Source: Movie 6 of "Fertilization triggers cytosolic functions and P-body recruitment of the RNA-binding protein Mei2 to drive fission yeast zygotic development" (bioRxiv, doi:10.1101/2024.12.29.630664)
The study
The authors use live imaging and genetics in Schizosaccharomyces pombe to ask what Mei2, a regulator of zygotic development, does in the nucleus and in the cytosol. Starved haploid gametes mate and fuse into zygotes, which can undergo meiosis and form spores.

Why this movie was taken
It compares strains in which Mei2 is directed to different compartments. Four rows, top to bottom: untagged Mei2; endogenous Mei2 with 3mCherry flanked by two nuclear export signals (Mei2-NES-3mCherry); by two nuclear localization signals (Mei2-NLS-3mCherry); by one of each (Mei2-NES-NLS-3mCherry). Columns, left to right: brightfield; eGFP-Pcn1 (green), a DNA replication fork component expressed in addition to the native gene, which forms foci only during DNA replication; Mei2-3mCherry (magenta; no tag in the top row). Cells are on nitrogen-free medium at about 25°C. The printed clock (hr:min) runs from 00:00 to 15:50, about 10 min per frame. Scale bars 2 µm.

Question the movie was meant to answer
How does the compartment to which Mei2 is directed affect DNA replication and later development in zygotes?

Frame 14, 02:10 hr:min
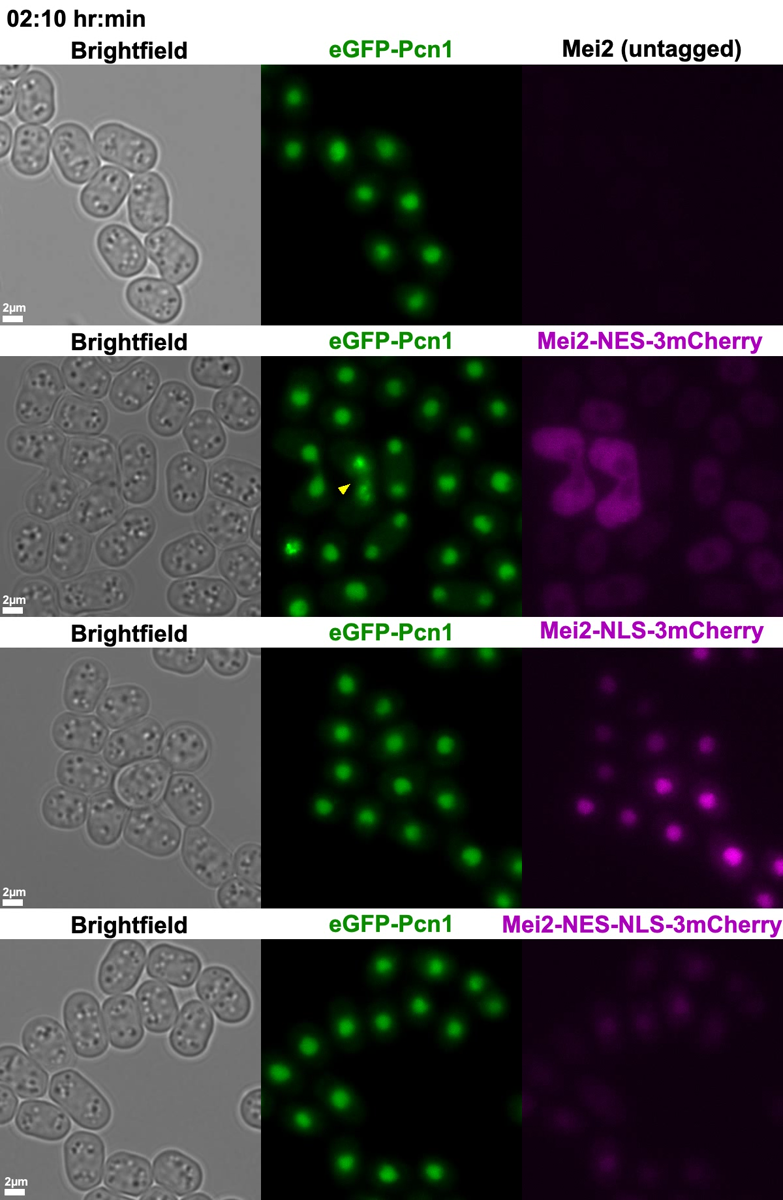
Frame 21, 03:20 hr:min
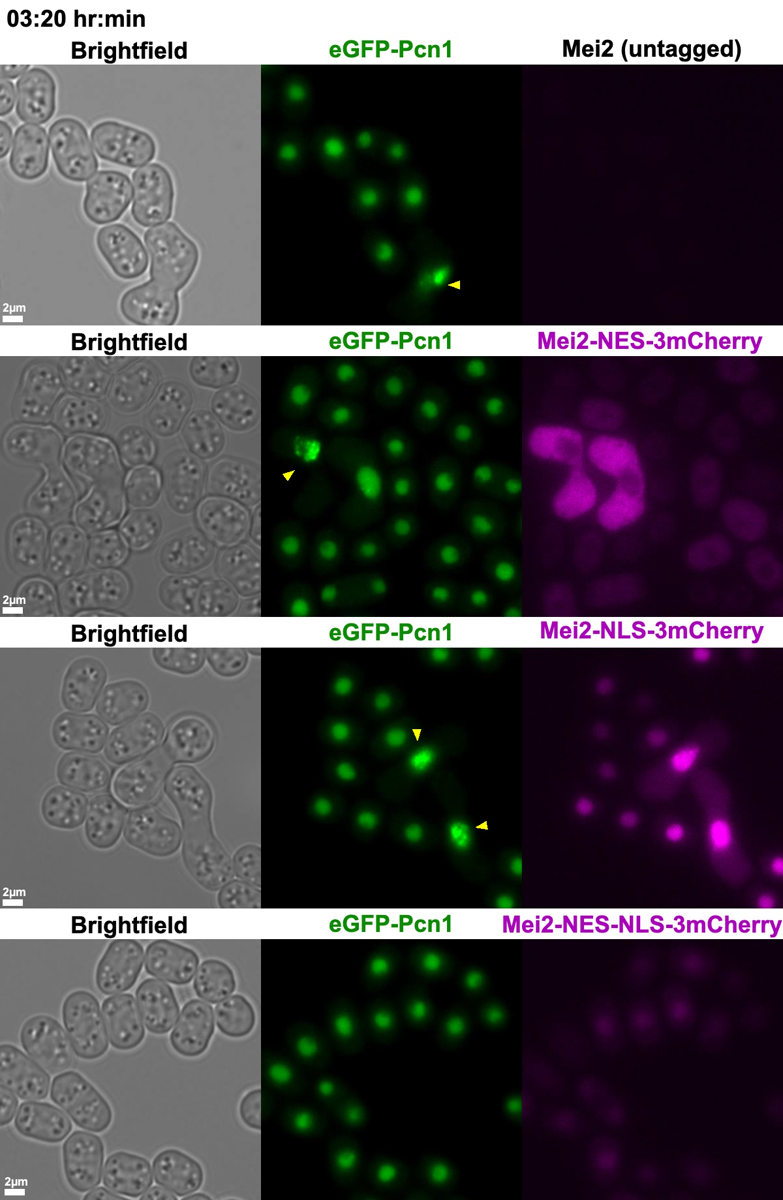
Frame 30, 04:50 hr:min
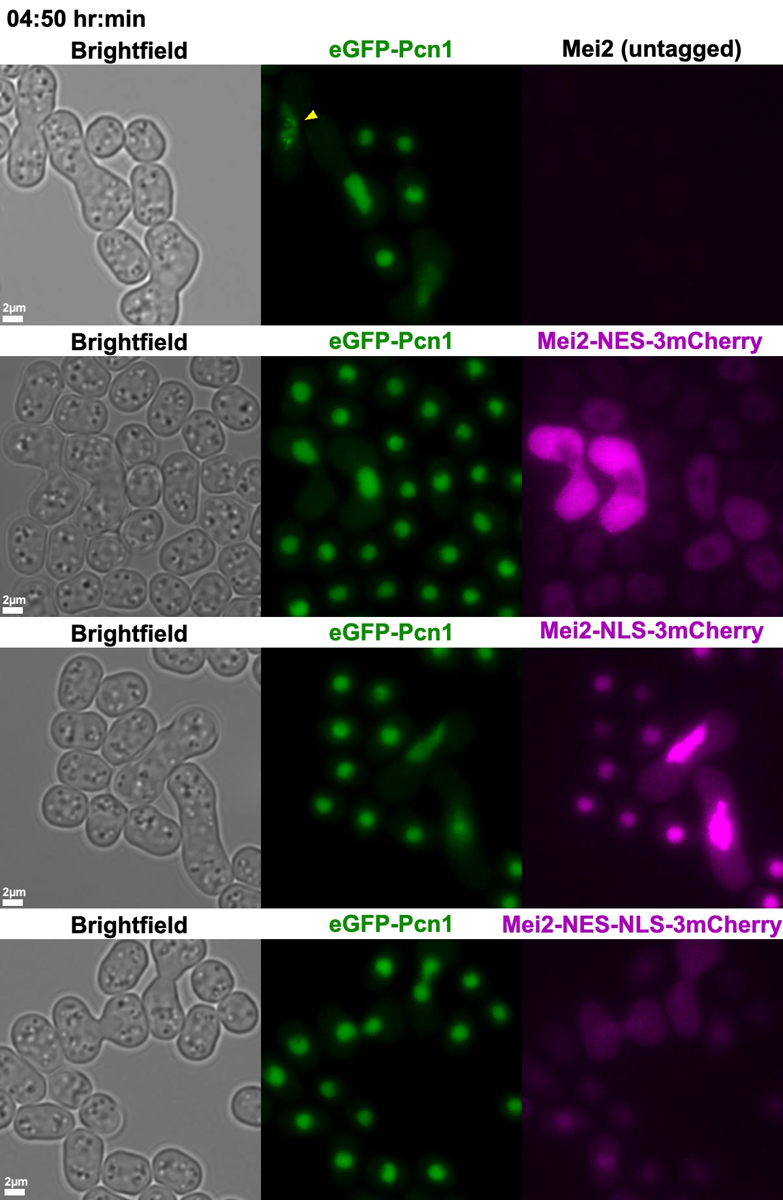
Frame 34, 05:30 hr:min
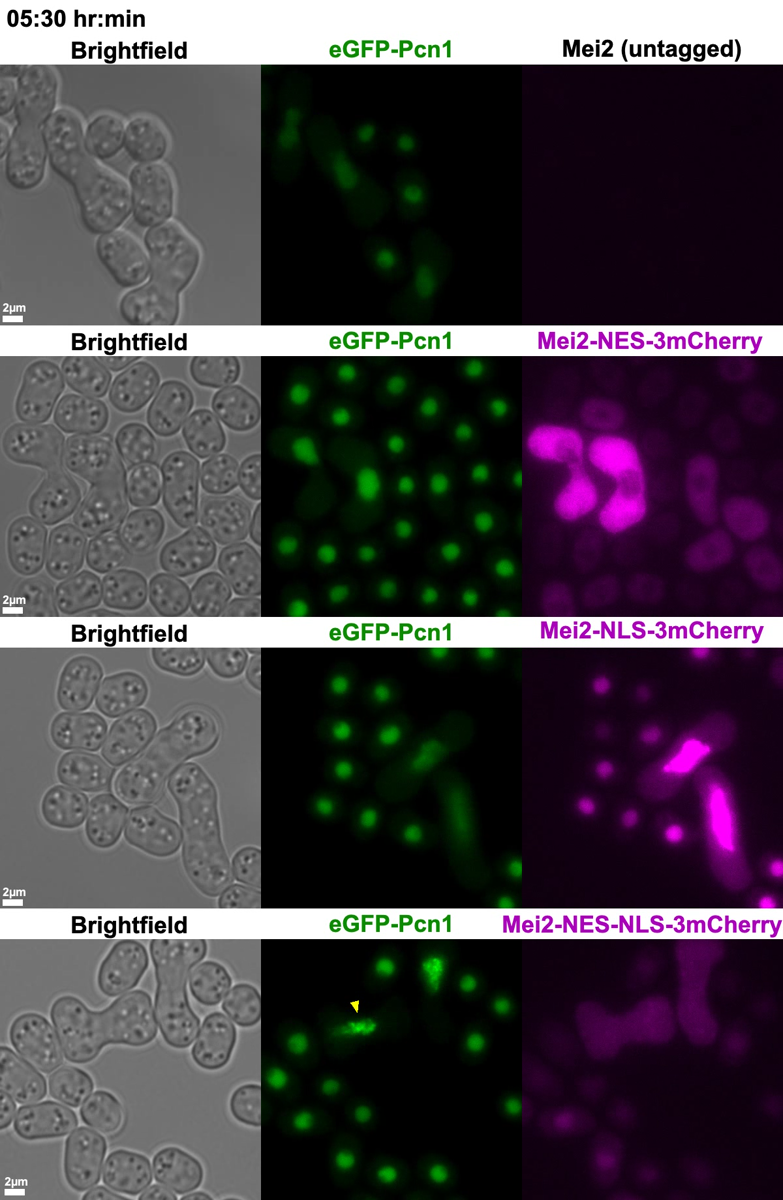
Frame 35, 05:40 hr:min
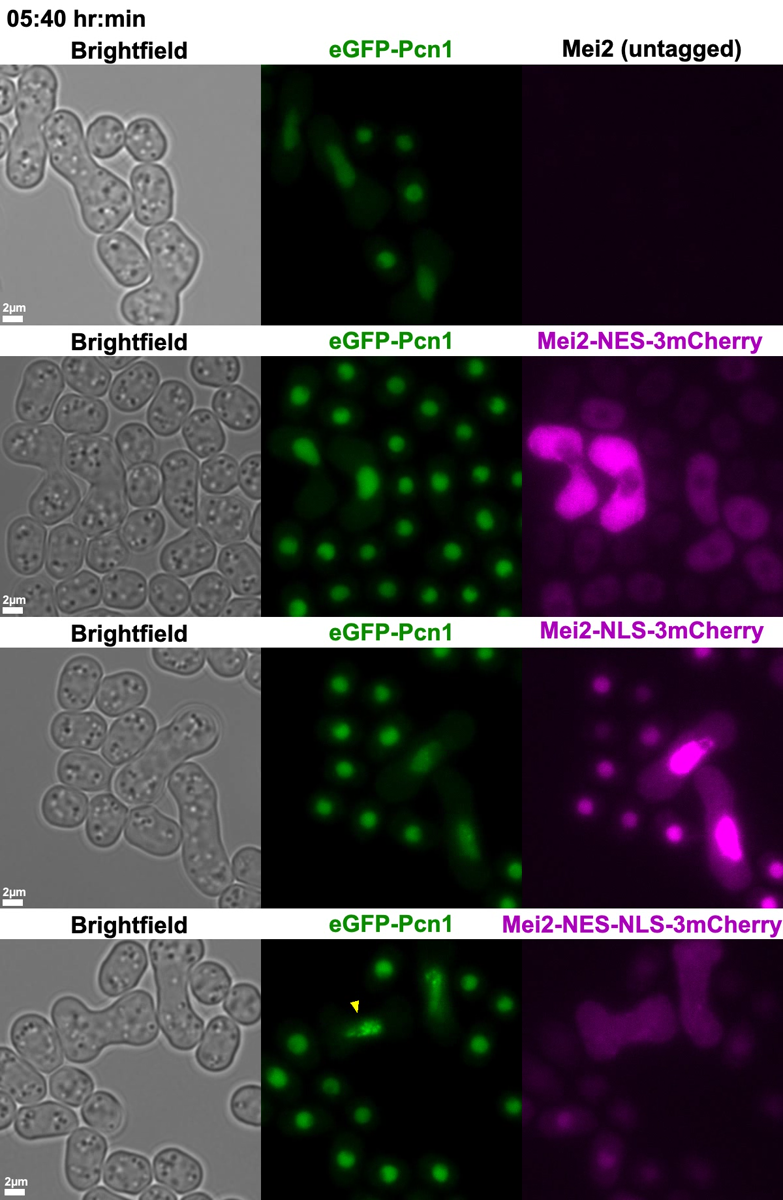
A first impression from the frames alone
Mei2-NES zygotes replicate, then keep one almost immobile nucleus while Mei2 keeps rising. Seen: Pcn1 foci appear from 02:10 and 02:30 and are gone by about 04:00. The merged nuclei then stay compact and nearly in place to 06:30, while Mei2-NES brightens and remains low in the nucleus. In the other three strains, nuclei elongate and shift from late S phase. Known: Mei3 can promote S phase without Mei2, and nuclear Mei2 restrains Mmi1. Inference: S phase separates from nuclear movement and the divisions according to Mei2's nuclear access. The missing movement places the defect earlier than meiosis I. NES-NLS zygotes progress, which argues against simple damage by the NES or the fluorescent tag.

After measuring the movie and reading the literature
Zygote nucleus stalls without Mei2 in nucleus
In the two filmed fission yeast zygotes where the meiosis regulator Mei2 was directed out of the nucleus, the nuclei fused and showed signs of DNA copying, but the fused nucleus then sat nearly still instead of sweeping back and forth as it did in the other strains.

What was not tested comes first: no ssm4 measurement, no spindle-pole or dynein marker, no movement data in meiRNA mutants or after meiRNA-L rescue. The cause below is therefore inferred; the stillness is measured.

In normal fission yeast zygotes the fused nucleus stretches and sweeps between the cell ends until shortly before meiosis I. In this movie, 2 of 2 Mei2-NES zygotes fuse nuclei, show replication foci (from frames 14-16 to about 22-25), and then stop moving. Their median step is 1.2-1.3 pixels per 10 minutes, the same as resting gamete nuclei (1.1-1.35). All six zygotes tracked in the other strains moved 3.5-8.0. A correlation measure needing no segmentation agrees, and it also finds motion in the same two cells during S phase. Controls have a short calm spell before dividing, so calm alone is not abnormal; here it starts soon after S phase and replaces the sweeping period. Shape is steadier than in controls, although median elongation overlaps one of them. Mei2-NES brightens and stays dimmer in the nucleus, but the rise is common to all tagged strains (Fig. S3G).

The NES row is a held image from frame 40 onward, so this movie shows stillness for only about 2.5-3 hours. In Movies 5 and 7 the nuclear shadow was stable in 7 of 7 selected zygotes: about 5 to 12 hours of live frames at 10 minutes each. Two of these, in Movie 7, drifted earlier, and neither movie marks S phase, so they support prolonged stillness but not its timing.

The paper reports replication, arrest before the divisions, no Mei2 dot or long meiRNA, and rescue by meiRNA-L. I found no report of nuclear movement in the passages and figures read.

A plain arrest is a poor explanation: zygotes lacking Mei4 stop before meiosis I yet move for over eight hours. The likely cause is known biology. Without the meiRNA dot, ssm4 is not expressed, and Ssm4 is needed for this movement. A nucleus caught in a narrow neck remains possible.

The reader's interpretation is partly supported. Replication and movement do separate in these two cells, and NES-NLS progress argues against simple tag damage. But Mei3 can drive replication without Mei2, so S phase here need not depend on Mei2-NES, and the movement defect may run parallel to the division block rather than precede it.

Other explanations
1. Generic pre-MI arrest or lack of Mei4: about 8%. mei4Δ movement persists >8 h, though in another study and strain.
2. Early entry to the normal late calm: about 8%. For: controls are calm before MI. Against: Mei4 ends movement and would be expected to be low here (inference).
3. Nucleus jammed in the narrow neck: about 8%. For: left zygote has a tail pointing into the neck, and in Movies 5 and 7 the shadow lies in or near the neck. Against: the mid zygote is wider and also still. Neck width was not measured, so this is open.
4. Tag, crowding or phototoxicity: about 6%. For: the NES field is the most crowded. Against: NES-NLS progresses; total levels similar (Fig. S3G, p=0.15).
5. Nuclear Mei2 acting outside meiRNA/Mmi1: about 10% (see novel case).
6. Held frames: excluded for frames 24-40, true from 40 on.
7. Aliasing by 10-min sampling: unlikely; 6 of 6 controls visibly move at the same sampling.

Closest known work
Nearest opened: PMC4077057 (passages). Same: without the meiRNA dot, mei4 and ssm4 are not expressed and cells do not sporulate. Left as new: the still nucleus after S phase when Mei2 is directed to the cytosol; the passages I read report no nuclear movement.
PMC1885245 (opened): Ssm4, Dhc1, Mcp5, Mcp6 needed for horsetail movement; ssm4 loss still gives asci, NES does not.
PMC4359684 (opened): mei4Δ arrests but moves >8 h; opposite motion at a similar arrest.
PMC7815208 (opened): Mei3 drives S phase without Mei2; about half of mei2Δ zygotes reach 4C and mei2-F644A replicates. It supports the reader's 'Known' claim.
PMC6789587 (opened): ssm4 carries a DSR; horsetail reviewed.
PMC6170507, PMC6898681 (abstracts only): meiRNA mutant arrests after S; sme2 RNA in pairing. Whether sme2Δ nuclei move was not checked.
Search was limited to open papers; older primary papers were not readable.

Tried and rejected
Movie 6 after 06:30 as evidence of arrest: rejected, held image.
Movie 9 mei4Δ as in-paper arrest control: no nuclear marker.
Movie 4 RRM mutants: by eye, every third frame, no S-phase marker; some fused nuclei look fixed. Dropped as support.
Kymograph points that went against stillness: Movie 7 zygote D SD 7.2 px in frames 40-55 and 2.4 in 55-70; zygote C 3.7 in 55-70. These may be fusion, karyogamy or slow settling, but I could not tell without a stage marker. Movie 5 zygote C late median step 1.44. The NES shadow (dark) and NLS signal (bright) are different readouts, and only Movie 5 NLS (2 zygotes) was tracked as contrast; its trace jumps after division.
First gamete control script failed and was rerun.

